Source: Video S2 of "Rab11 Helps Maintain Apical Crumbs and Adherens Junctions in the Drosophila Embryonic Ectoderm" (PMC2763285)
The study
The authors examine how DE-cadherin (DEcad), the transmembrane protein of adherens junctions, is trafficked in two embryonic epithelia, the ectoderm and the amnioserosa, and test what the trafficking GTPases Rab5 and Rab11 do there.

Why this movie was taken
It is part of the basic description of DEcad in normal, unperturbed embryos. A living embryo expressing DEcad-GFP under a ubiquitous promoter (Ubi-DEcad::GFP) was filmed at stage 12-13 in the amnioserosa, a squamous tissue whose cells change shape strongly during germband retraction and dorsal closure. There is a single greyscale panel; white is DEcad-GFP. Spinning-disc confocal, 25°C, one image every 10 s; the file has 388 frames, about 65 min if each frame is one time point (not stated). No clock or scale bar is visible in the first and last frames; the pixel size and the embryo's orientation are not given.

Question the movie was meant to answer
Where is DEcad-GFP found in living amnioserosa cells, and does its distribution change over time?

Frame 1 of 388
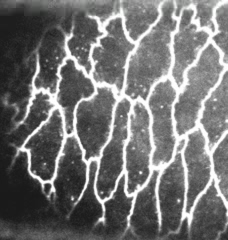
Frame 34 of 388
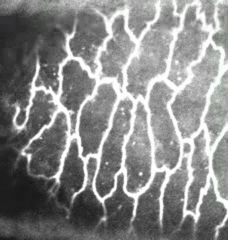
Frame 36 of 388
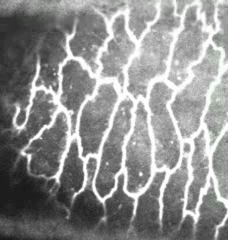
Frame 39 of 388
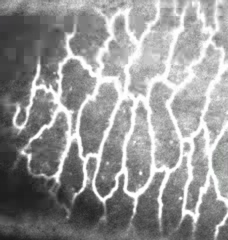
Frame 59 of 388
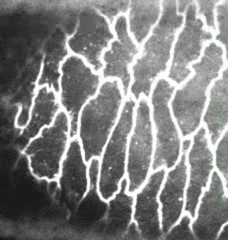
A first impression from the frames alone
A short contact collapses to an apparent four-cell point with a thick DEcad-GFP node, and no new contact grows. At the start the neck ends in a clear short contact. The contact shortens and crumples by about frames 111-133, carries a small pocket above it around frames 155-233, and is nearly a point from about frame 299. A thick DEcad-GFP lump, lying mainly toward the lower-left cell, remains at the meeting point to the end. Neighbour exchange is considered rare in this tissue, so this could be a stalled exchange in which cadherin and folded membrane pile up faster than they are removed. That cause is inferred. Contacts are near saturation and sheet tilt could hide a residual contact.

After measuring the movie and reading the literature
One cell contact shrinks unevenly, then stays short
In the sheet of cells covering the fly embryo's back, one short contact between two cells shrinks and reopens, then stays close to the shortest length the movie can show, without the two side neighbours forming a lasting contact; the cause is untested.

Two tests the proposal needs could not be run: a z-stack to exclude tilt, and unsaturated cadherin to measure pile-up. A third, whether area pulses drive the shortening, was run and did not pass.

The amnioserosa is a thin sheet whose cells squeeze and relax while normally keeping their neighbours. The first reader saw one contact, at the neck of an oval cell (U) above another (D), collapse to an apparent four-cell point with a thick cadherin lump, and suggested a stalled exchange with cadherin piling up.

The shortening is real in this 1 contact. The distance between its ends falls from about 9.6 to 2-3.4 pixels, with crumpling and a pocket on the way. It is not one collapse: the contact reopens, and is back at 9.8 pixels at frame 156 before the net loss. From about frame 300 it stays short.

It is probably not a four-cell point. Synthetic four-way points read as zero with the side cells touching; the movie's values suggest 3.5-4.5 pixels left. Against this, 9 of 388 frames read below 2 pixels. The side cells touch in 2 of 388 frames, so no lasting new contact formed. One other short contact shrank to 3 pixels and regrew to 7.8, so nearness to a point does not imply exchange.

The lump is partly overlap. Its area is 1.27 times expectation in frames 180-289, when 8% of other vertices match it, and 1.14 late, when 26% do; its radius stays large. Area declines instead of building up, but contacts are near display maximum, so accumulation is neither shown nor excluded.

Length resembles U's area, but surrogates give p 0.06-0.3, there is no relation in frames 1-100, and 6 of 43 other contact-area pairs are as correlated. Cell L's area follows with a 22-frame lag (p 0.002, uncorrected), a lead only. Cause is therefore untested.

The source paper describes junctional, vesicular and tubular cadherin here, not this event. Its figure clock does not fit 10 s per frame well, so I give frames. Published work covers removal of ruffled junction in this tissue, stepwise interface shortening and stalled four-way vertices elsewhere. The nearest paper found no vanishing amnioserosa junctions in closure; a contact that nearly vanishes without exchanging does not contradict it. This is one modest case of a known kind.

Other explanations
1. Stalled neighbour exchange with cadherin piling up because removal is too slow (first reader). For: plateau from about frame 300, no lasting L-R contact, node radius ratio still 2.48 late. Against: a residual contact is likely; node area excess falls from 1.27 to 1.14, within other vertices' range. Amount and removal rate cannot be measured. About 0.12.
2. Tilt or focus hiding a longer contact. For: one plane, drift, curved sheet, blurred upper region. Against: the four arms stay sharp to the end. Needs a z-stack; not excluded. About 0.2.
3. The lump is only overlap of lines plus saturation. For: late area ratio 1.14, 26% of vertices as large; amplitude-1.0 overlap model nearly matches the late radius. Against: radius at frames 180-289 matched by 3% of vertices. Likely for much of the late node, less so mid-movie.
4. Pulling by a neighbour. L's area follows contact length by 22 frames (r 0.84-0.89, surrogate p 0.002, one of 18 uncorrected tests). A lag search of 40 frames in a slow signal makes this a lead only. R shows nothing (p 0.5 or more). About 0.1.
5. A very early exchange, or loss of U. Against: U's area stays about 1400-2070 px2 without decline; L-R touch in 2 frames. About 0.05.

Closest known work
Nearest: PMC10775355 (opened, passages): tens of amnioserosa in dorsal closure, no vanishing junctions and no exchanges except at ingression. Same: no lasting exchange. Differs: stage 12-13, and one contact comes close to vanishing. What is left as new: this single near-vanishing, held contact.
PMC6291457 (opened, passages): amnioserosa junction length falls with cell area; ruffled excess is removed by endocytosis. Same tissue; no near four-way vertex in the passages read.
PMC3077405 (opened, passages): wavy amnioserosa membranes later straighten; Rab5DN makes them wavier. Same folding; no vertex event in the passages read.
PMC5589913 (opened, passages): stepwise interface shortening with Rab35 ratchet in germband extension. Same uneven shortening; different tissue, and interfaces complete.
PMC11500814 (opened, passages): stalled and reversible fourfold vertices, 15-40 min in axis elongation. Same kind; other tissue.
PMC4656187 (opened, passages): amnioserosa area fluctuations of 1.5-6 min. PMC3856716 was not available. PMC5703647 and PMC8211246 seen as abstracts only.

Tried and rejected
Area pulses of U as the driver: proposed from a check, then withdrawn as a claim after surrogates, epoch slopes and control contacts (p 0.06-0.3; r -0.07, 0.88, 0.61, 0.42 in four successive epochs). A ratchet: full reopening at frame 156 and unestablished cycles leave it unsupported. Late plateau as loss of coupling: slope falls from 1.03 to 0.33 to 0.16 px per 100 px2 but area also varies less late, so not claimed. First U-D length was wrong because label D leaked into background; replaced by a local box. Cadherin amount by brightness: rejected, saturated. Field-wide census: labels broke up near edges; only the (92,128) contact was used, after viewing. A pocket near (150,185) was not used, its lower border is faint. Synthetic vertices have simplified geometry and similar, not identical, marker placement, so residual length is an estimate.

